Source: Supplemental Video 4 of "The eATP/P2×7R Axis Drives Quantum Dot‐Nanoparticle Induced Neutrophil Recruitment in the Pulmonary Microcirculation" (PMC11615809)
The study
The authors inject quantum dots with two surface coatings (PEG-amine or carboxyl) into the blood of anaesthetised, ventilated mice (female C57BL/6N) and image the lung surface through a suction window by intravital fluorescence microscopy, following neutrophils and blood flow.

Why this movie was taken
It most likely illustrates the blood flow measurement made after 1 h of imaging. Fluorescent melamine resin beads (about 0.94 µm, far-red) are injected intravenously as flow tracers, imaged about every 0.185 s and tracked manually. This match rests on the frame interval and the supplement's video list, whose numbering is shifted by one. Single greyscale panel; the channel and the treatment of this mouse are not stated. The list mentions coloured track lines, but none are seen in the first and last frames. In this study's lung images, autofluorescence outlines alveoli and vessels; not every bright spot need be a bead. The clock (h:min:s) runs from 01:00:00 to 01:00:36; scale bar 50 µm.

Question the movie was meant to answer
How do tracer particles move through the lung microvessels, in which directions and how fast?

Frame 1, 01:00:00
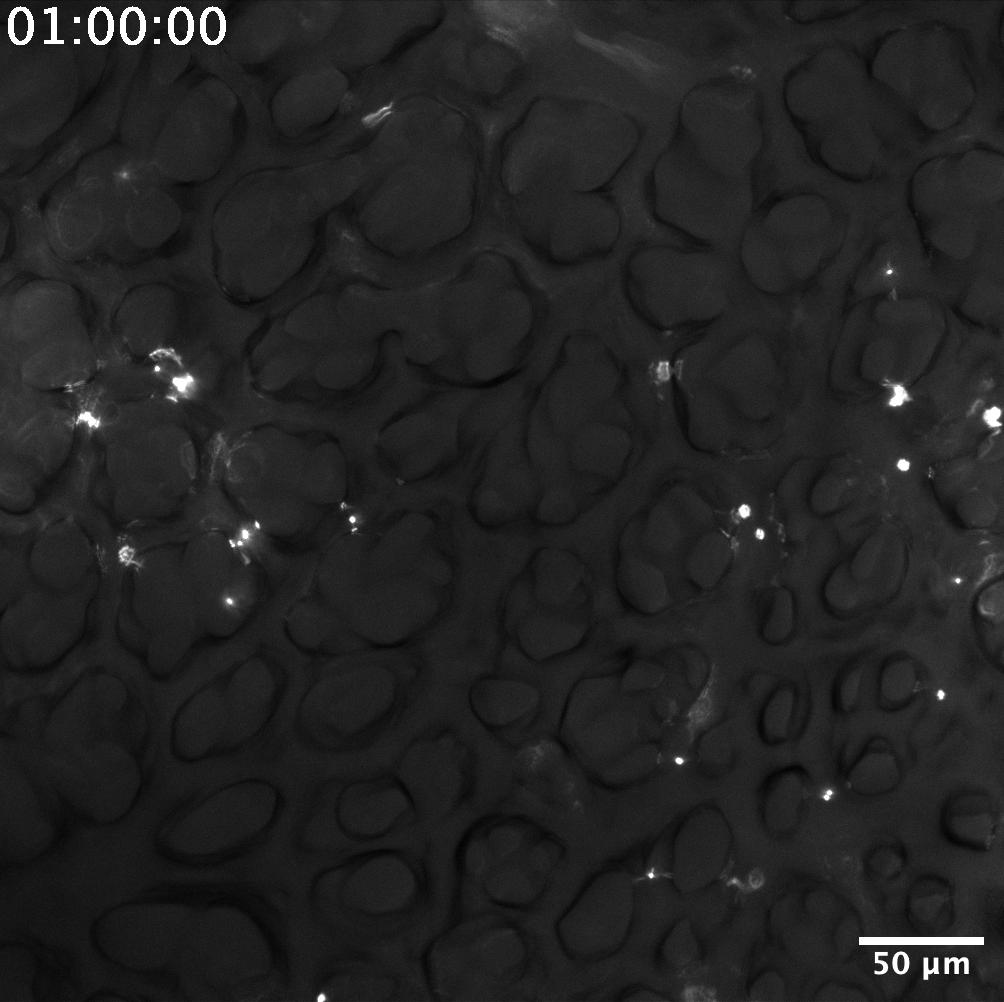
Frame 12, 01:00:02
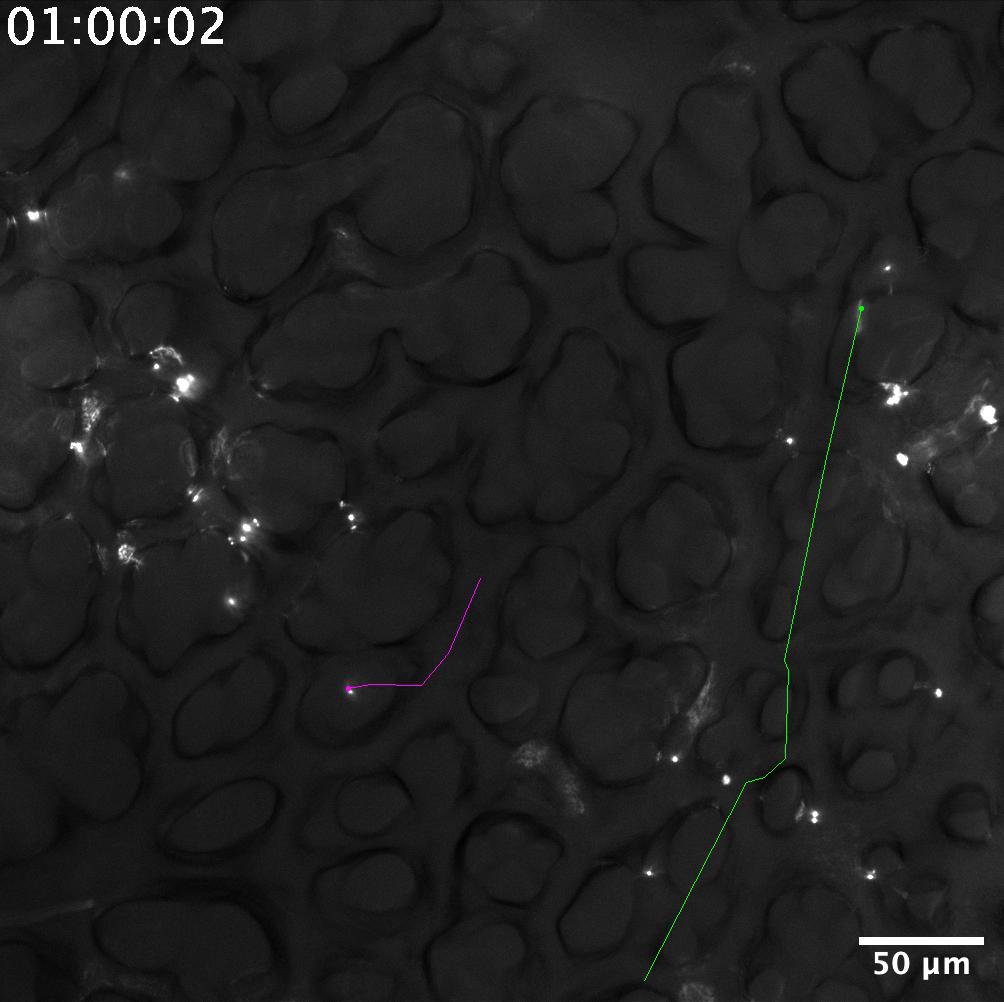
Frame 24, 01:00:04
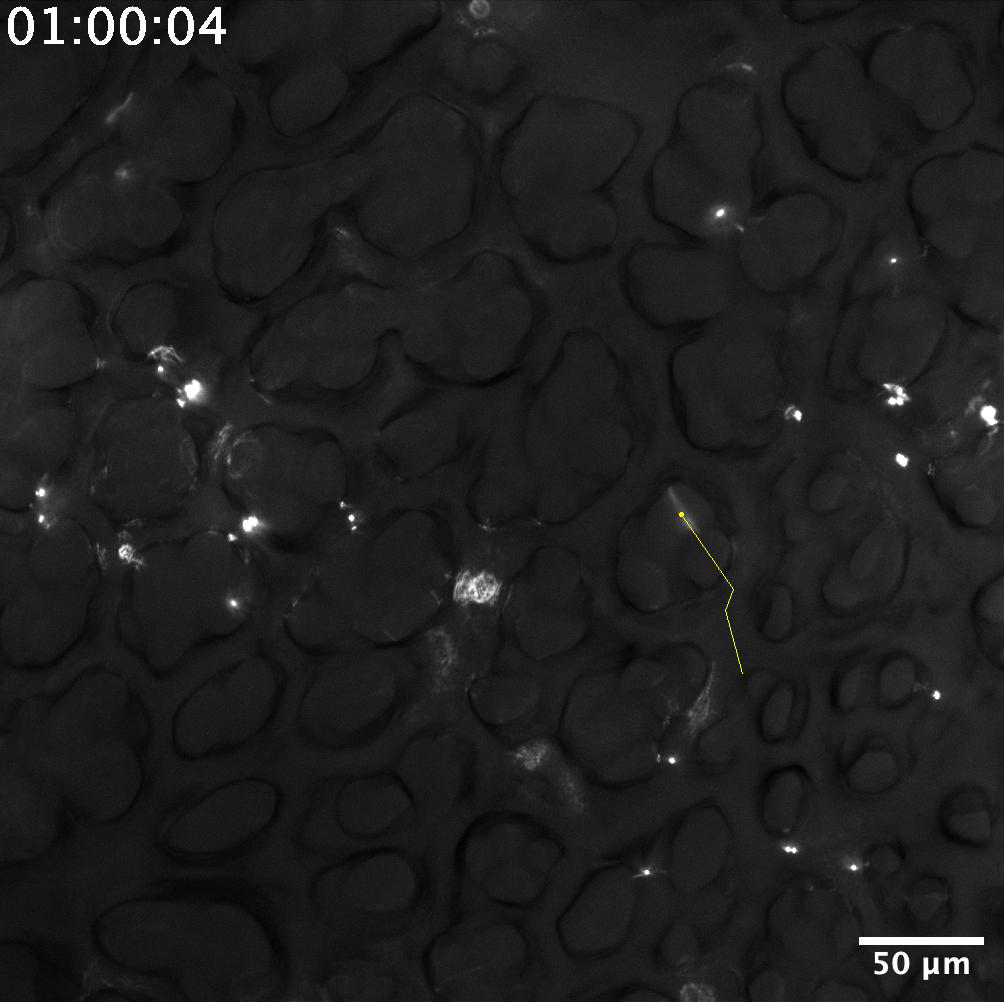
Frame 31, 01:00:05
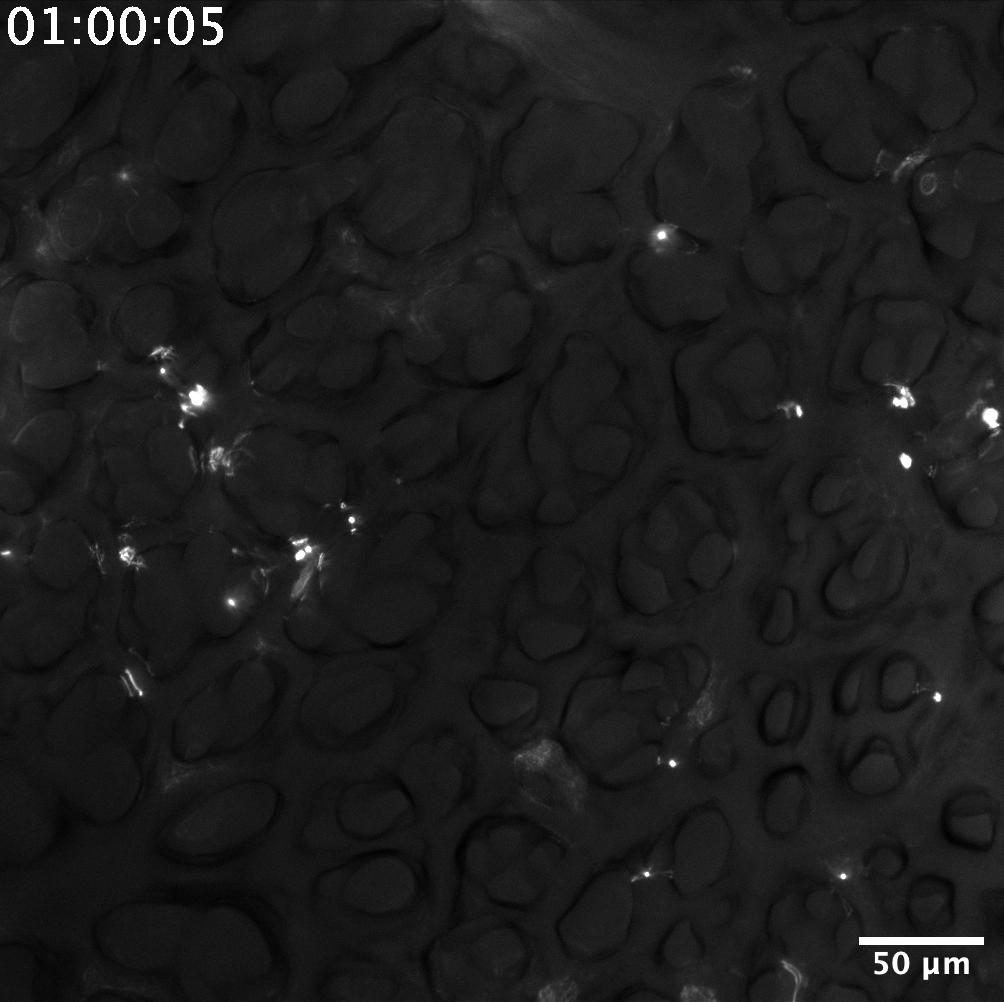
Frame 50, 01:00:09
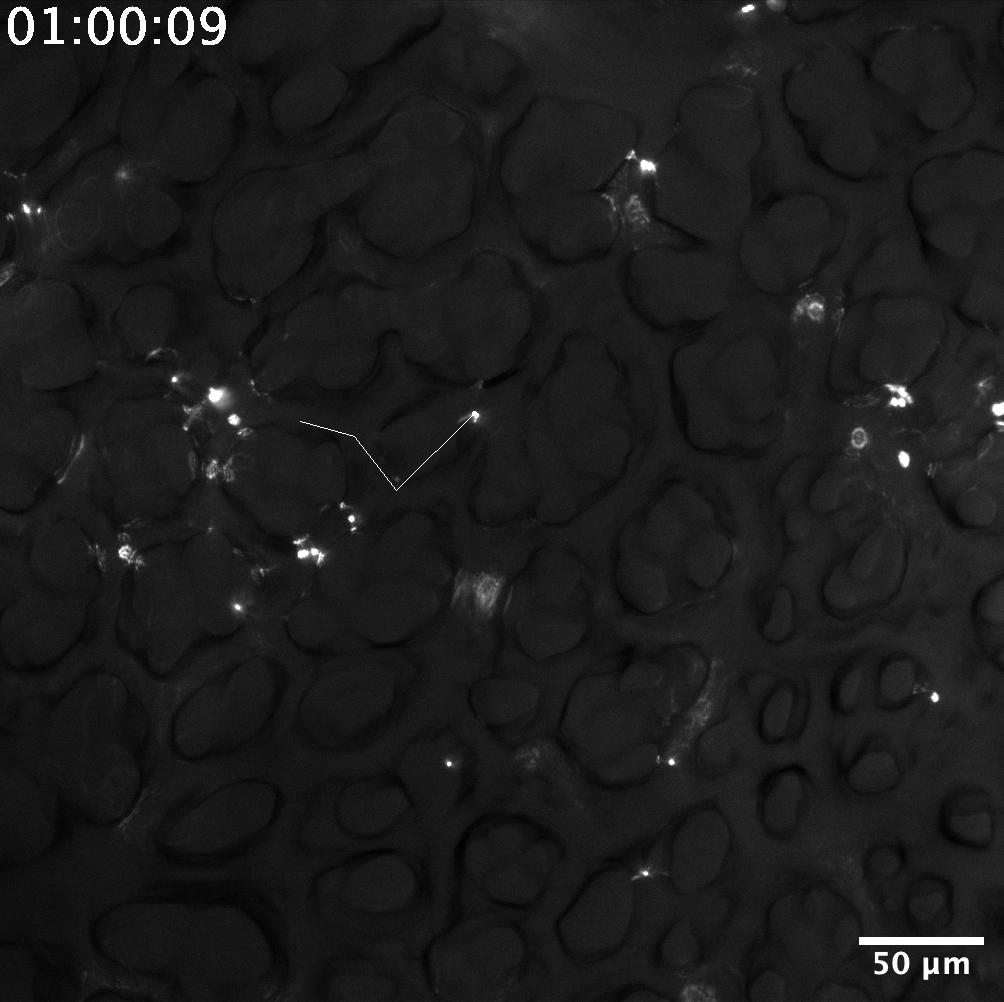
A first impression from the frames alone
Two arrest sites in series on one segment, visited in the same order by successive bead groups. Seen: at the start a bead cluster stands between two alveoli. Between frames 29 and 31 it hops to a second site roughly 15-20 µm away and stays there to the end. About 27 s later a lacy bead group leaves a nearby junction, becomes compact, and stops by frame 188 within about 4 µm (estimated by eye) of the place the first cluster occupied just before its hop. It is still there at frame 200. The notes describe accumulation beside the stalled cluster, but not that the newcomer takes over its old position. Inference: arrest is set by fixed geometry or a fixed adhesive or cellular obstacle, not by the particular bead. The segment may act as a ratchet with two stops. Caution: it rests on two groups, and the occupied downstream site may itself force the newcomer to stop.

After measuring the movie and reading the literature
Two bead clumps stop nearby, not same spot
Two bright clumps stopped in turn in one tiny lung vessel, but the second parked 7 to 9 micrometres from where the first had rested, and none of 33 newly stopped clumps in the movie reused a spot vacated earlier within 8 micrometres, so a fixed two-step trap is not supported.

The movie shows fluorescent flow tracers crossing the surface capillaries of a mouse lung. The first reader saw one clump hop from one stop to another and, 27 s later, a second clump take over the first stop, and inferred a fixed two-stop ratchet. The test that this needs, reuse of stopping places, came out against it.

Two clumps did stop in turn on this segment. After drift correction (at most 1.2 pixels), one stands in a septal gap for frames 1-28, creeping a few micrometres, then moves about 24 um and settles. A lacy group held at the junction upstream leaves around frames 180-185, becomes compact, and stands still from frame 187 to the end.

They did not stop at the same place. The newcomer rests 7-9 um from every position where the first rested; the 3 um match exists only at frame 29, when the first was already moving, and an overlay shows them side by side. Of four groups seen entering the gap, two stopped and two did not: one crossed it in a single frame, 108, and one passed the parked newcomer at frames 190-192.

Across the field, 0 of 33 isolated new arrivals fell within 8 um of a place vacated earlier (2.6 expected by chance); six planted reuses were detected. With 37 s of one movie, rare reuse cannot be excluded. I also tested whether arrivals queue behind lodged bodies. A first, contaminated count said yes; the cleaned count says no, 3 of 33 against 2.6 (p=0.48), although one laxer setting stays positive (8 of 39, p=0.03).

So what is seen is stop-and-go passage with two nearby stops. Why each stopped is untested: there are no vessel walls, depth or cell labels. Whether the bodies are bead aggregates, beads on cells or quantum dot clusters like those in the paper's Fig 1B is also open. Identity across the hop is slightly uncertain, because another group arrived from the right in the same frames.

The source paper uses the beads only for flow speed (Figs 2C, 3C, 5D, 6C; text). Its two other opened movies cannot test the claim. Hops through lung capillary segments and abrupt stops at junctions, with flow continuing, are published for stromal cells and likened to neutrophils (PMC7933415), and capillary hindrance of leukocytes is long known (PMC7145899). What remains new is only a small negative count.

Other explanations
1. Fixed geometric or adhesive trap with two stops (first reader). For: 2 bodies on one segment, same order. Against: 7-9 um mismatch, 2 of 4 groups not held, 0 of 33 reuses with a working positive control. About 0.1. 
2. Newcomer stopped because the downstream place was occupied. For: it halts 16 um behind it. Against: two other groups passed while it was occupied; field-wide test null (3 of 33, p=0.48), with one laxer setting positive (p=0.03). About 0.1. 
3. Different lanes or depths of the septal sheet. For: side-by-side overlay, bypassing, defocused rings. Against: no depth data either way. About 0.1 as the sole cause; compatible with the best explanation. 
4. Identity swap at the hop: a second group arrives from the right at f29-30 and a streak leaves in f31. The two-part shape at f30 favours the left group staying. About 0.2 that the identity is wrong; compatible with any rival. 
5. What the bodies are: bead aggregates, beads on cells, or quantum dot clusters. QD clusters persist in lung microvessels in Fig 1B and the dot name (655) lies near the bead emission (686 nm). Channel and treatment are unknown, so this is untested; it does not rescue the trap. 
6. Artefact of drift or splicing: <=1.2 px, no duplicates. Below 0.03.

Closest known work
Nearest, opened: PMC7933415. Stromal cells in mouse lung 'moved in hops through capillary segments', 'similar to neutrophils', and stopped abruptly at vessel junctions without apparent occlusion. Same: hop, stop, continued flow. Differs: large cells rather than bright bead groups; no test of site reuse in the passages read. What is left as new: only the small negative count of site reuse (0 of 33 in one 37 s movie). 
PMC7145899 (opened): review; alveolar capillaries retain leukocytes by mechanical hindrance and adhesion (citing Gebb 1995, Kuebler, Lien). 
PMC13419584 (opened): neutrophils pause locally in lung capillaries. 
PMC6176021 (opened): nanoparticle aggregates with neutrophil DNA occlude rabbit ear vessels. 
PMC7220926 (not opened, abstract): a neutrophil raises branch resistance and the next takes the other branch. 
PMC13197843 (not opened, abstract): tumour cell clusters break up at capillary bifurcations.

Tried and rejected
First version: reuse below chance, adjacency to occupied sites above chance (16 of 59, chance 7.7, p=0.002; 11 of 42, chance 4.9, p=0.008). Both were contaminated by fragments and flicker of parked clusters. Cleaned reuse test: still none. Cleaned adjacency: vanishes at 8-16, 8-20 and 10-20 um (3 of 33, p=0.48-0.78), and persists only when the exclusion is 6 um (8 of 39, p=0.03), where fragments return. My earlier queueing reading is therefore dropped. An intensity balance to decide whether the f108 group joined the downstream cluster was inconclusive (saturation). First event-detection script failed. Neutrophil movie not analysed for site reuse.

